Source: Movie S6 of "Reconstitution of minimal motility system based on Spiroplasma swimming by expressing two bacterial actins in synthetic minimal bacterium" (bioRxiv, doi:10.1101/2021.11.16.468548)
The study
The authors put genes from the swimming helical bacterium Spiroplasma eriocheiris into JCVI-syn3.0B (syn3B), a synthetic near-minimal bacterium that is normally roughly spherical and non-motile, and ask what each protein does to cell shape and behaviour. The genes include five classes of SMreB (Spiroplasma versions of MreB, the bacterial actin), numbered 1 to 5 and grouped by sequence as 5 and 2, 4 and 1, and 3.

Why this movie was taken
It is part of a set of strains each expressing two SMreBs. Six separate phase-contrast views are shown, with no fluorescent marker; cells appear dark on grey. Labels give the pair: 3-2 (top left), 3-5 (top right), 3-1 (middle left), 3-4 (middle right), 5-2 (bottom left), 4-1 (bottom right). The printed clock runs from 0.0 to 4.9 s, about 0.03 s per frame. Scale bar 2 µm. The supplement's caption says "a single protein for 10 s", which does not match the labels or clock; the panel labels and main text indicate pairs.

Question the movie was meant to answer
What shape do cells with each SMreB pair have, and how, if at all, do they behave over time?

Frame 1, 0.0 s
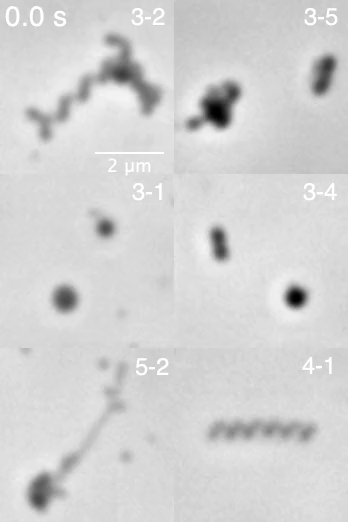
Syn3B cells have no peptidoglycan wall, so a flexible membrane bounds them and, with little internal scaffold, they normally round up. Spiroplasma is also wall-less, but it holds a helix with an internal cytoskeletal ribbon containing fibril protein and SMreBs. It swims by switching the handedness of that helix along the body. MreB-family proteins bind ATP and polymerise into filaments, many of which bind membrane. In walled bacteria they guide wall synthesis, whereas here any filament must bend the membrane directly. The experiment asks which SMreB pairs can shape the cell, and whether any can also make it move.

The pairs already differ. The 4-1 cell is a regular helix of about six turns over roughly 3 µm, so its membrane is probably held by an ordered, curved scaffold. The 3-2 cells form a zigzag chain joined to a branched clump, and the 5-2 assembly has a rounded body drawn into a thin thread with thicker, crooked segments, suggesting less uniform shaping. The 3-1 cells remain near-spherical, one with a faint projection. The 3-4 and 3-5 views contain compact or two-lobed forms, which could be dividing or touching cells, and 3-5 also has a clump. Motility cannot be judged from one frame.

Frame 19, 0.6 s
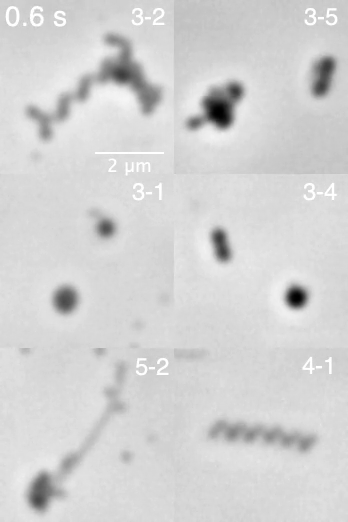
The 4-1 helix pivots and flexes but does not swim. One end stays almost in place while the other swings by a few tenths of a micrometre, mostly within the first 0.1 s; the body then bows slightly around 0.3-0.4 s and partly straightens. Its roughly six turns keep their spacing, so the putative SMreB scaffold seems stiff enough to hold the coil yet lets the whole body bend. No kink or change of coil travels along it, as would be expected in *Spiroplasma* swimming. Thermal jostling of a cell loosely held at one end is the simplest explanation, though weak active bending cannot be excluded.

The two-lobed 3-5 cell rocks and returns near its starting position, and small particles elsewhere wander, consistent with Brownian motion. The 3-2 chain, 3-1 spheres and 5-2 thread hold their shapes, with the 3-4 pair only jiggling. So far, shaping by these pairs is not accompanied by propulsion.

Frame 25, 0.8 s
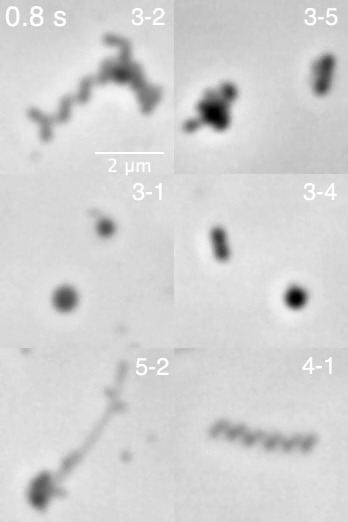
The 4-1 helix bends again without going anywhere, this time in the opposite direction from its 0.3-0.4 s bow. It keeps a slight bow of the earlier kind until about 0.7 s, then takes on the reverse bow within a frame or two at 0.8 s, its middle dipping while its ends move by only about 0.1 µm. About six turns remain along the body, with no obvious reversal or travelling kink, so the bend is in the helix axis and the coil itself persists. A flexible filament-supported membrane tube jostled by the surrounding fluid would bend either way like this. A brief active bend is still possible, but irregular bows of alternating sense lack the repeated, directional pattern expected of propulsion.

The 3-5 clump creeps sideways by roughly 0.15 µm, its lobes keeping nearly the same arrangement, so it is probably diffusing or drifting as one attached mass. Its two-lobed neighbour only rocks slightly. The 3-2 chain, 3-1 spheres, 3-4 cells and 5-2 thread keep their forms, which suggests that whatever shapes them is stable on this timescale.

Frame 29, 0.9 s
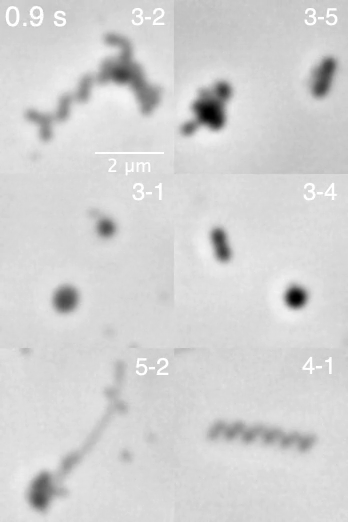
The bow in the 4-1 helix relaxes within about 0.1 s: its middle rises back into line over successive frames, while its ends move little and about six turns remain. The coil axis therefore seems elastic, with the putative SMreB-supported membrane tube recoiling against viscous drag after a bend. Bending and recovery without net displacement fits thermal fluctuation better than a swimming stroke, though a small active bend that relaxes passively would look similar.

The 3-5 clump shifts about another 0.15 µm. Its upper lobe stays fixed relative to the core, but its small lower lobe swings by roughly 0.1 µm, so that attachment is probably flexible. The neighbouring two-lobed cell tilts a few degrees, and the far end of the 5-2 thread sways slightly, as thin, compliant bodies do in fluid. The 3-2 chain, 3-1 spheres and 3-4 cells keep their shapes, so still no pair shows clear propulsion.

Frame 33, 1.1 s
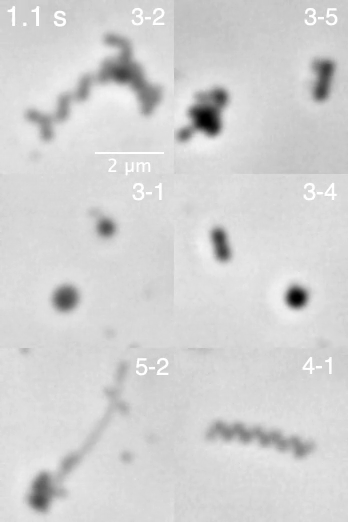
The 3-5 cell appears to roll about its long axis, and this exposes more of its shape. Over about 0.1 s, a short side lobe emerges at its upper end, turning the two-lobed outline into a hook. A fainter flank was already present on that side, so the lobe was probably there but overlapped or out of focus. Rapid outgrowth is less likely, although a flexible lobe swinging outward could look similar. This corrects the earlier two-lobed description: it is a more complex form, perhaps a branched cell or several attached cells.

The neighbouring clump moves about 0.2 µm, its main lobes travelling together while another lobe becomes clearer, consistent with drift plus slight rotation.

The 4-1 helix shows that its coil is three-dimensional. Its strokes, slanted one way since the start, become an upright zigzag at about 1.0 s, when the cell is at its sharpest, and begin to slant the other way at 1.1 s. The change happens along the whole body at once, as when the focal plane crosses the middle of a coil; a handedness switch spreading from one end should change the strokes in sequence. The body also bows briefly and tips at one end by about 0.15 µm, keeping about six turns. The 5-2 thread sways slightly; the 3-2, 3-1 and 3-4 shapes hold.

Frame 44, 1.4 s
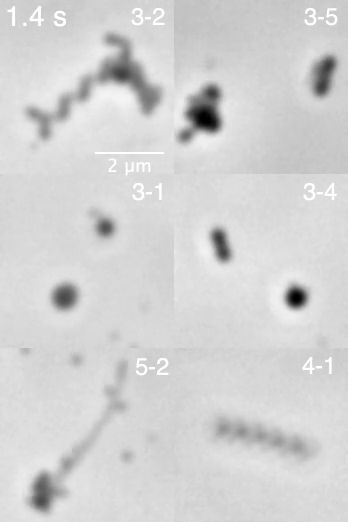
The focal plane passes through the 4-1 helix and away from it as a whole, whether because the cell moves in depth or because the focus is changed. By 1.1 s its strokes slant opposite to those of 0.0-0.9 s, alike along the whole body, which is expected when focus moves from one side of a three-dimensional coil to the other. They then soften over about 0.3 s into a row of blurred spots, with their spacing unchanged. The fading is therefore defocus, not loss of the coil. Handedness cannot be read without knowing the focus direction. The axis shifts sideways only about 0.1 µm, so nothing here suggests swimming.

In the 3-5 cell, the side lobe that formed the hook returns to lie along the flank by 1.3 s. This quick reversal strengthens the case for rolling, or a swinging lobe, over outgrowth. The neighbouring clump, which slid about 0.4 µm in one direction from 0.8 s, stops by about 1.2 s and turns by 10-15°. The two-lobed 3-4 form briefly tilts and returns. In 5-2, the thick segment near the thread's base resolves into two beads for about 0.1 s, probably by twisting. The 3-2 and 3-1 forms persist, still without propulsion.

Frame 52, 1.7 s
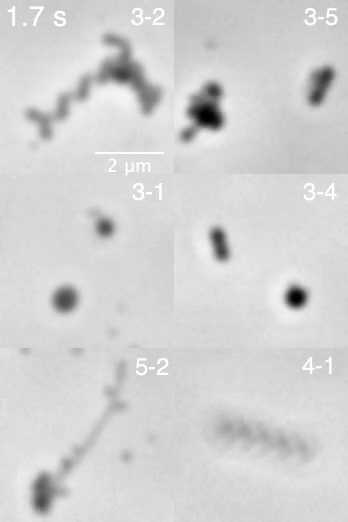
The 4-1 helix goes further out of focus while staying almost in place laterally, so it is not swimming along its axis; the images cannot tell movement of the cell in depth from a change of focus. Its image weakens and broadens, and the spots give way to faint chevron-like strokes, yet evenly spaced turns can still be followed. The coil therefore probably persists. The changing stroke pattern is no evidence of a handedness switch, because defocus alone can produce it.

The 3-5 cell rocks back and forth by roughly 10-15°, then shifts about 0.3 µm, mostly in the last 0.1 s and largely along its long axis. Its flank lobe becomes clearer at the upper end again, in keeping with repeated small rolls. The irregular rocking and single short shift suit thermal motion, though one step cannot exclude weak flow. The cell has stayed within about 0.4 µm of its starting place, so it is probably loosely held and not freely diffusing. The neighbouring clump barely moves.

The lobed body of 5-2 turns slightly at the base of its thread, where the thick segment has closed up and then splits into two beads again, a quick reversal that favours twisting over growth. The 3-2, 3-1 and 3-4 forms hold, with no pair yet propelling itself.

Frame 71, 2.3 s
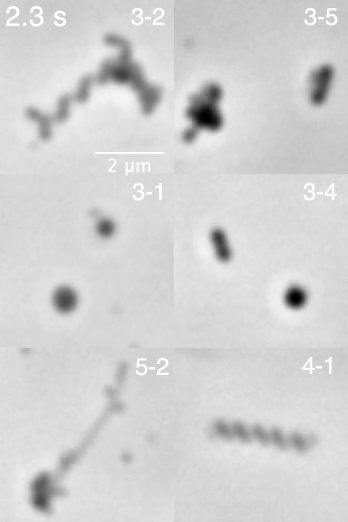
The 4-1 helix comes back into focus with its coil intact, confirming that the earlier fading was defocus and not disassembly. It is still blurred and slightly arched at 1.9 s, then straight and sharp by 2.0 s, again with evenly spaced turns at the same pitch of about 0.5 µm. The putative SMreB scaffold therefore kept the membrane coiled throughout, and the arch relaxed within about 0.1 s, as the earlier bow did. Its strokes now slant as they did at 1.1-1.2 s in place of the chevrons, as expected when focus returns to that side of the coil, so this is not evidence of a handedness switch. Focus is regained within two or three frames with hardly any sideways travel, which fits a change of microscope focus at least as well as a cell moving in depth, and shows no swimming.

The 3-5 cell keeps rocking by 10-15° in both directions, and the two-lobed 3-4 form tilts briefly at 1.9 s and returns, both without net travel. The lobed 5-2 body becomes more notched, probably by turning slightly, and a small bump shows beside the thick segment near the thread's base for a frame or two at about 2.1 s. The 3-2 chain and 3-1 spheres hold their shapes.

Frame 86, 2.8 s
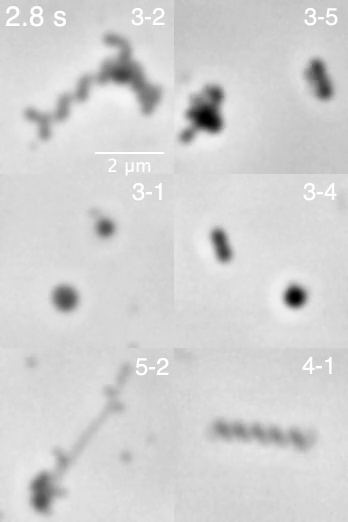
The 3-5 cell makes its largest turn so far, swinging about 35° in the plane while its centre moves only 0.1-0.2 µm. It comes almost upright by 2.5 s, covers most of the remaining angle by 2.6 s, then holds the new tilt. The faint flank also changes along its length, so the cell probably rolls as it turns. Thermal rotation alone can turn a free body about 1 µm long by tens of degrees in 0.1 s, and this turn brings no sustained travel, so no motor is needed to explain it.

In 5-2, a short side projection becomes visible at about 2.8 s on the thick segment near the base of the thread. Its sudden appearance suggests a bent part rotating into view more than new membrane growth, though a flexible arm swinging out would look the same.

The 4-1 helix pivots by roughly 0.1 µm at one end and keeps about six turns, again resembling passive motion of a stable coil. The 3-2, 3-1 and 3-4 forms persist.

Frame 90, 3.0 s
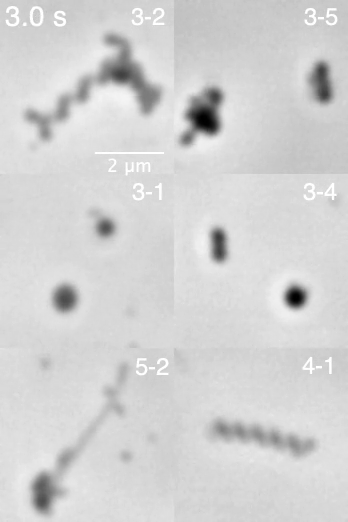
Several small bodies turn without travelling, which again looks like thermal rotation. The two-lobed 3-4 form holds its tilt at first, then swings about 15-20° towards upright within the last 0.1 s. Its waist becomes clearer as it turns, so the waist probably comes into better view rather than constricting in so short a time. The 3-5 cell reverses part of its recent large turn, by roughly 10-15°, supporting random rocking over sustained rotation.

In 5-2, the projection near the base of the thread folds back against the thick segment by 2.9 s. This quick reversal argues against new membrane growth. The crooked node farther along also changes outline while the lobed body changes little, so the thread may be twisting or its short arms swinging locally.

The 4-1 helix pivots at one end by another 0.1-0.2 µm, keeping about six turns with no travelling kink. The 3-2 chain and 3-1 spheres hold their forms.

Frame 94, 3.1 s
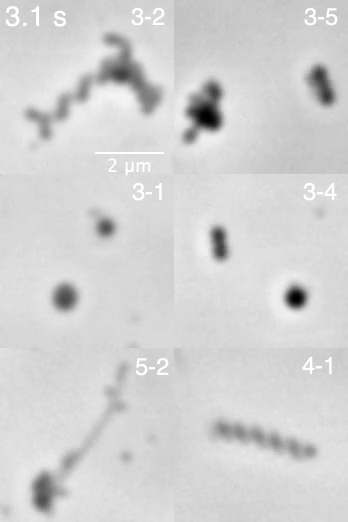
The 3-5 cell makes another quick, reversing turn, which fits random thermal rotation better than a motor. It first leans a few degrees one way, then swings about 20-25° the other way within roughly 0.1 s, while its centre moves only about 0.1 µm. Its side flank becomes more distinct near the upper end, so it probably rolls as it turns. The adjacent clump shifts by a similar small distance with its lobes in nearly the same arrangement, and the two-lobed 3-4 form tilts about 10° and partly returns, keeping its waist.

In 4-1, one end dips by 0.1-0.2 µm while the other stays nearly fixed. The final turn changes from an open hook to a compact spot, perhaps because the helix rolls slightly or that end shifts in focus. About six turns remain, without a travelling kink.

In 5-2, the short arm at the far node swings to point more sideways, supporting flexible or twisting branches over growth. The 3-2 and 3-1 forms hold.

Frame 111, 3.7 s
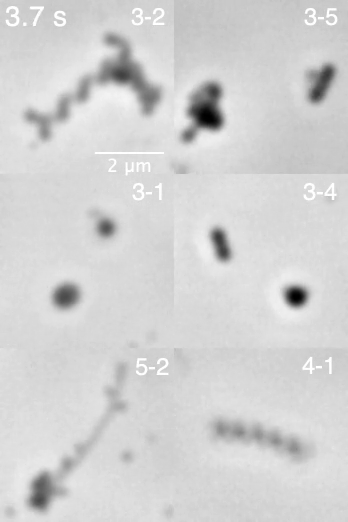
The 3-5 cell makes its largest turn yet. After rocking towards upright and back by 3.4 s, it swings through vertical to the opposite lean, about 45° in roughly 0.3 s and mostly after 3.5 s. Its centre moves little, so thermal rotation remains sufficient. As it turns, the faint flank stands out as a short side lobe, supporting a branched or attached form that is probably also rolling.

The round 3-4 cell changes its outline within a single frame at about 3.6 s. A slight bulge near its top gives way to a clearer one on its upper flank, and the new outline then holds. The cell barely shifts, so it probably rolls abruptly in place and shows that it is not a perfect sphere; a small flexible bulge flipping over would look similar.

The 4-1 helix stays sharp until about 3.6 s, then blurs within 0.1 s. One end fades more than the other, so the body probably tilts in depth as well as defocusing. The turns that can still be followed keep their spacing, suggesting that the coil persists.

In 5-2, the thick segment near the thread's base again resolves into two beads, more likely a twist than new membrane growth. The larger 3-1 cell shifts about 0.1 µm; it is slightly oval, about 15% longer than wide, and its long axis turns. The 3-2 chain holds.

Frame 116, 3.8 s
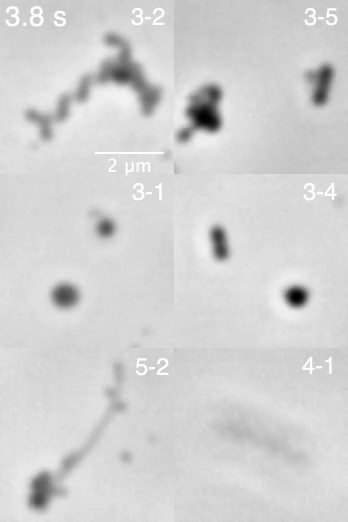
The 4-1 helix fades almost completely as its distance from the focal plane increases. Its spots give way to faint chevrons by about 3.75 s, then to a broad streak with no turns that can be counted, while the fringes on either side spread away from it. The streak keeps roughly the same length, orientation and position, so the cell has not swum along its axis, and disassembly of the coil is not needed to explain the fading. Whether the coil persists must wait until focus returns. So large a defocus with so little sideways movement points to a change of microscope focus more than to diffusion of the cell.

The 3-5 cell swings about 20-25° to near upright within 0.1 s, then leans back by roughly 10°. Its side lobe stays attached and distinct, in keeping with thermal rotation of a branched or joined form. The 3-4 doublet tilts slightly towards upright.

In 5-2, the two beads near the thread's base merge into one thickening, a quick reversal that favours twisting over growth. The larger 3-1 cell stays slightly oval as its long axis turns by roughly another 30°, so it is a slightly non-spherical body rotating.

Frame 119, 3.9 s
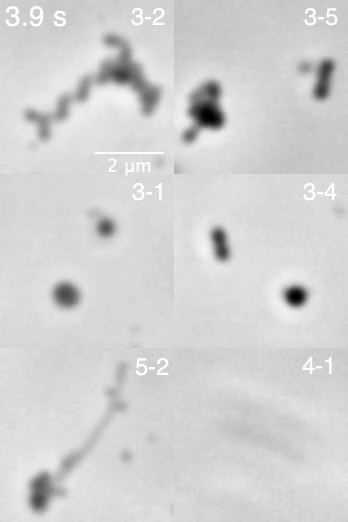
The 3-5 cell's side lobe swings outward until it looks like a small blob on a faint neck, which supports an arm or attached body that the cell carries and not a bulge on its flank. Over about 0.1 s the lobe's distance from the upper end of the main body grows by some 0.2 µm, step by step, while the body moves only about 0.15 µm and keeps its tilt and length. The cell could be rolling so that a foreshortened arm comes into the image plane, or the neck could be a thin, flexible membrane tether. The faint link does not show whether this is one branched cell or two joined cells, and growth or separation is not needed to explain it.

The neighbouring clump drifts about 0.1 µm with its lobes in place, and the 5-2 thread's tip sways by a similar amount. The 4-1 cell fades further to a barely visible streak, so its coil still cannot be assessed. The 3-2, 3-1 and 3-4 forms hold.

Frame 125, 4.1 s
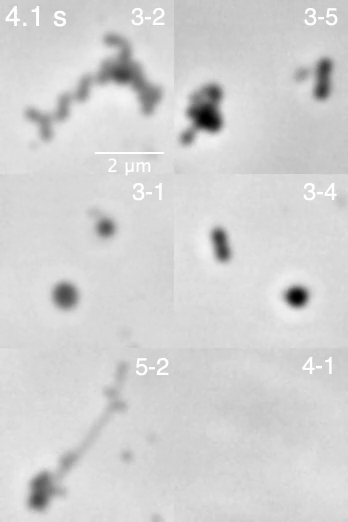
The 3-5 cell keeps its side lobe at a distance while its main body rocks, which strengthens the case for a carried arm or an attached body. Over this interval the lobe moves by about 0.2 µm along the cell's flank, away from the upper end, and looks more drawn out. The body's centre moves less than 0.1 µm, and its rocking leaves it 5-10° more upright. A rigid turn would carry the lobe in this direction but probably not so far, so the link may also flex, or the cell may roll. The lobe neither drifts freely away nor returns to the flank, so separation is not seen, though the faint neck cannot prove membrane continuity.

The neighbouring clump shifts about 0.1 µm with its lobes in place, a jiggle about the spot it has held since about 1.2 s, as expected of a loosely attached mass and not of one diffusing freely.

The faint 4-1 streak merges into the background, so neither its coil nor its movement can be assessed. The 3-4 doublet tilts slightly and returns; the 3-2, 3-1 and 5-2 forms hold.

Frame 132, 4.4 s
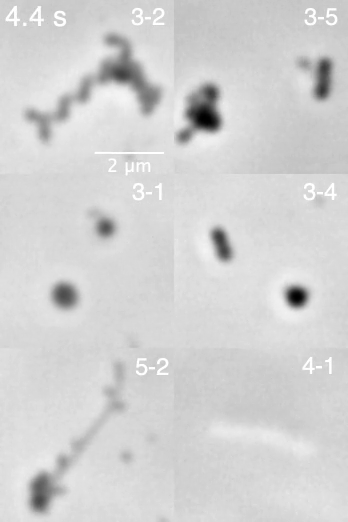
The 4-1 cell becomes visible again, so its earlier disappearance was not loss of the cell. A streak emerges by about 4.2 s and strengthens by 4.3 s, with roughly the same 3 µm length, position and orientation. Its contrast is now reversed, and the fringes beside it have kept spreading outward, so this reappearance comes from still greater defocus and not from a return toward focus. The streak looks bowed, then slightly straighter by 4.4 s, probably from passive bending. Turns cannot be resolved, so the coil's survival remains unproven, but the cell has not swum away.

The 3-5 body leans about 10° further by 4.3 s, then swings back to nearly upright. Its lobe shifts about 0.2 µm back toward the upper end, and it keeps rising while the body's return swing should lower it. This supports a flexible link or rolling.

In 5-2, the thick segment near the thread's base resolves again into two beads, strengthening the case for twisting over growth. The 3-2, 3-1 and 3-4 forms hold.

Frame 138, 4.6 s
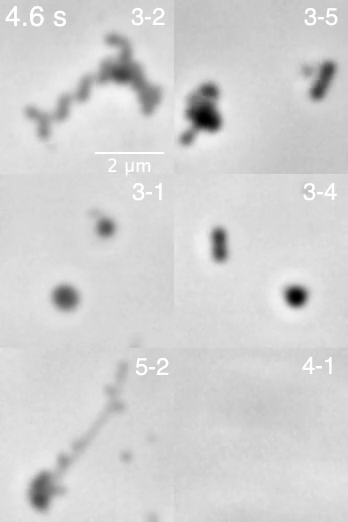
The 4-1 cell slips from view again without leaving its place, and the order of the changes shows that focus is now returning toward it. Its bowed, contrast-reversed streak straightens by about 4.5 s, consistent with passive recoil of the body axis. It then fades within 0.1 s, one end lasting longest, which suggests a tilt in depth. The side fringes draw back in, and the image passes through the same faint stage that it passed through at about 4.1 s, in reverse order. Coil survival is still untested.

The 3-5 body leans about 20° within the first 0.1 s, then nearly holds its tilt. Its lobe stays level with the upper end until the last frames, then drops 0.1-0.2 µm down the flank and closer to it. Such motion relative to a steady body again favours a flexible link or rolling over rigid rotation.

The 3-4 doublet rocks about 20° to upright, and its waist sharpens as it did near 3.0 s, so this is probably a change of view, not constriction. The 5-2 body turns into a notched crescent as its thread tip sways about 0.1 µm. The 3-2 and 3-1 forms hold.

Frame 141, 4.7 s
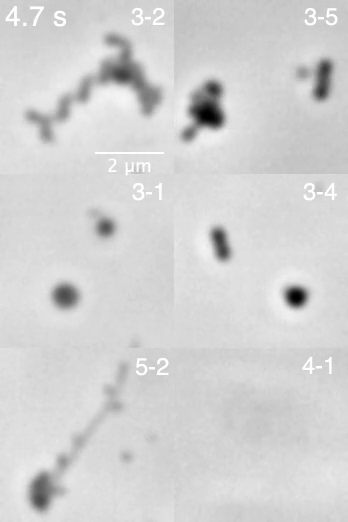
The 3-5 cell carries its side lobe outward as its main body swings about 15° towards upright, reversing most of its recent lean. The body's centre barely moves, while the lobe shifts about 0.15 µm away from the flank and looks rounder and darker. A rigid turn in the plane would push the lobe mainly down the flank, so the extra outward movement again suggests rolling or a flexible link. The neighbouring clump drifts about 0.1 µm.

The 3-4 doublet passes upright by only a few degrees, then swings back about 20° to the lean it has kept for most of the movie. Its waist becomes less distinct as it returns. This reversal supports changing view over constriction.

A faint small body beside the fork at the end of the 3-2 chain comes up against one prong and merges with its outline, so the prong looks longer and tilted. The zigzag and the prong itself hold.

The 4-1 cell's location shows only a broad, faint shadow. It resembles the stage passed at about 4.0-4.1 s, so focus is probably still returning, but coil survival remains untested. The 3-1 and 5-2 forms hold.

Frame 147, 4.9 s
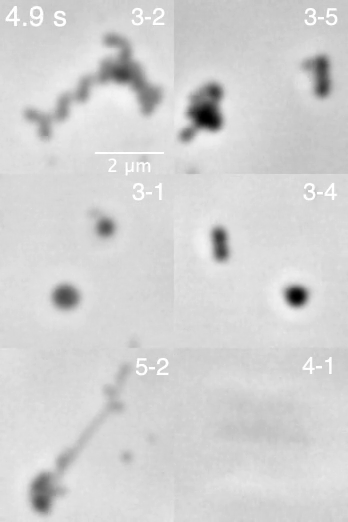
The 3-5 cell's lobe swings back in to rejoin the upper end, restoring the hook seen near 1.1 s, so it has stayed with the cell and not separated. It rises early, hovers, then closes against the body within the last 0.1 s, while the body rocks roughly 10-15° to upright. Rolling or a flexible link still explains this.

The 3-4 doublet swings upright by 4.8 s and partly returns, its waist clearer again, which fits a change of view. In 5-2, the beads near the thread's base merge once more, supporting twisting over growth. The 3-2 chain and 3-1 cells hold.

The 4-1 cell shows as dark bands that strengthen as the fringes beside them move inward, so focus is coming back, but not far enough to resolve turns. Its coil has been untested since about 3.8 s.

By the movie's end, 4-1 has shown the clearest helix, 3-2 a zigzag chain and 5-2 a threaded form, but no pair has shown clear propulsion. SMreB pairs can probably shape this membrane without making the cell swim, at least over 5 s.

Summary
Syn3B has no wall, so introduced SMreB filaments could bend its membrane directly. At 0.0 s the 4-1 cell forms a helix of about six turns over 3 µm (pitch about 0.5 µm), 3-2 a zigzag chain joined to a clump, and 5-2 a lobed body with a thin thread. The 3-1 cells are near-spherical; 3-4 shows a round cell and a doublet, and 3-5 a compact cell and a clump.

The 4-1 helix pivots, bows one way at 0.3-0.4 s and the other at 0.8 s, and recoils by 0.9 s. At about 1.0 s its strokes reverse their slant along the whole body at once, as when focus crosses a three-dimensional coil. It blurs and returns with its coil intact by 2.0 s. From 3.6 s it defocuses strongly, reversing contrast by 4.3 s, and by 4.9 s focus is only partly returning. So much defocus with so little sideways movement probably reflects the microscope more than the cell. The 3-5 clump slides about 0.4 µm between 0.8 and 1.2 s, then stays put; its neighbour rocks, turning about 45° by 3.7 s, and carries a side lobe out and back (3.9-4.9 s). The round 3-4 cell changes outline abruptly at 3.6 s, probably by rolling, and the doublet rocks; 5-2 sways and probably twists. The 3-2 and 3-1 forms barely change. These motions fit thermal agitation of loosely held cells, because they stay within a few tenths of a micrometre. The medium's viscosity is not given.

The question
The movie answers partly. Shape differs between these examples: 4-1 is helical (clear at 0.0 and 3.0 s), 3-2 zigzag and branched, and 5-2 lobed and threaded, while 3-1 is near-spherical and 3-4 and 3-5 are mostly compact. These forms persist between 0.0 and 4.9 s, except that the 4-1 coil cannot be assessed after about 3.8 s.

Cells pivot, rock and flex, but none shows sustained directional travel or a kink moving along a helix. In the companion Movie S5, by contrast, a 5-4 cell travels several micrometres in 10 s and its end-to-end span varies between about 2.0 and 3.7 µm, whereas the 4-1 cell's span stays near 3.2 µm. The 4-1 helix is therefore static by comparison. A review of this system says that force needs SMreB1 or 4 together with SMreB2 or 5 [PMC13310574], which none of the six pairs here supplies. Immotility is still not proved by a few cells per pair, five seconds and probable attachment. Phase contrast also shows no filaments, so their shaping role remains inferred.

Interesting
1. The 4-1 coil keeps its turn spacing while its axis bows and recoils within about 0.1 s (0.8-0.9 s). An elastic scaffold could set the coil, apparently without fibril protein if only the two SMreBs were added. The recoil is clear; the scaffold is a guess. Cryo-electron tomography and bending analysis of many cells, with ATPase mutants, would test it.

2. The 3-5 cell's side lobe moves partly independently of its body, then rejoins it (3.9-4.9 s). It could be a flexible membrane arm, perhaps from incomplete division, or an attached cell. Attachment is likely, continuity unknown. A membrane dye, DNA stain and photobleaching across the neck would distinguish these.

3. In the companion Movie S4, cells with SMreB1 or SMreB4 alone are round or oval like the parent, so the 4-1 helix probably needs both. A cell with SMreB2 alone already has a rounded body with a long thread, so the 5-2 form may owe most to SMreB2. Partner identity may set filament curvature. Confidence is low with so few cells; expression levels could differ. Blind shape counts, matched protein levels and co-polymerisation assays would test it.

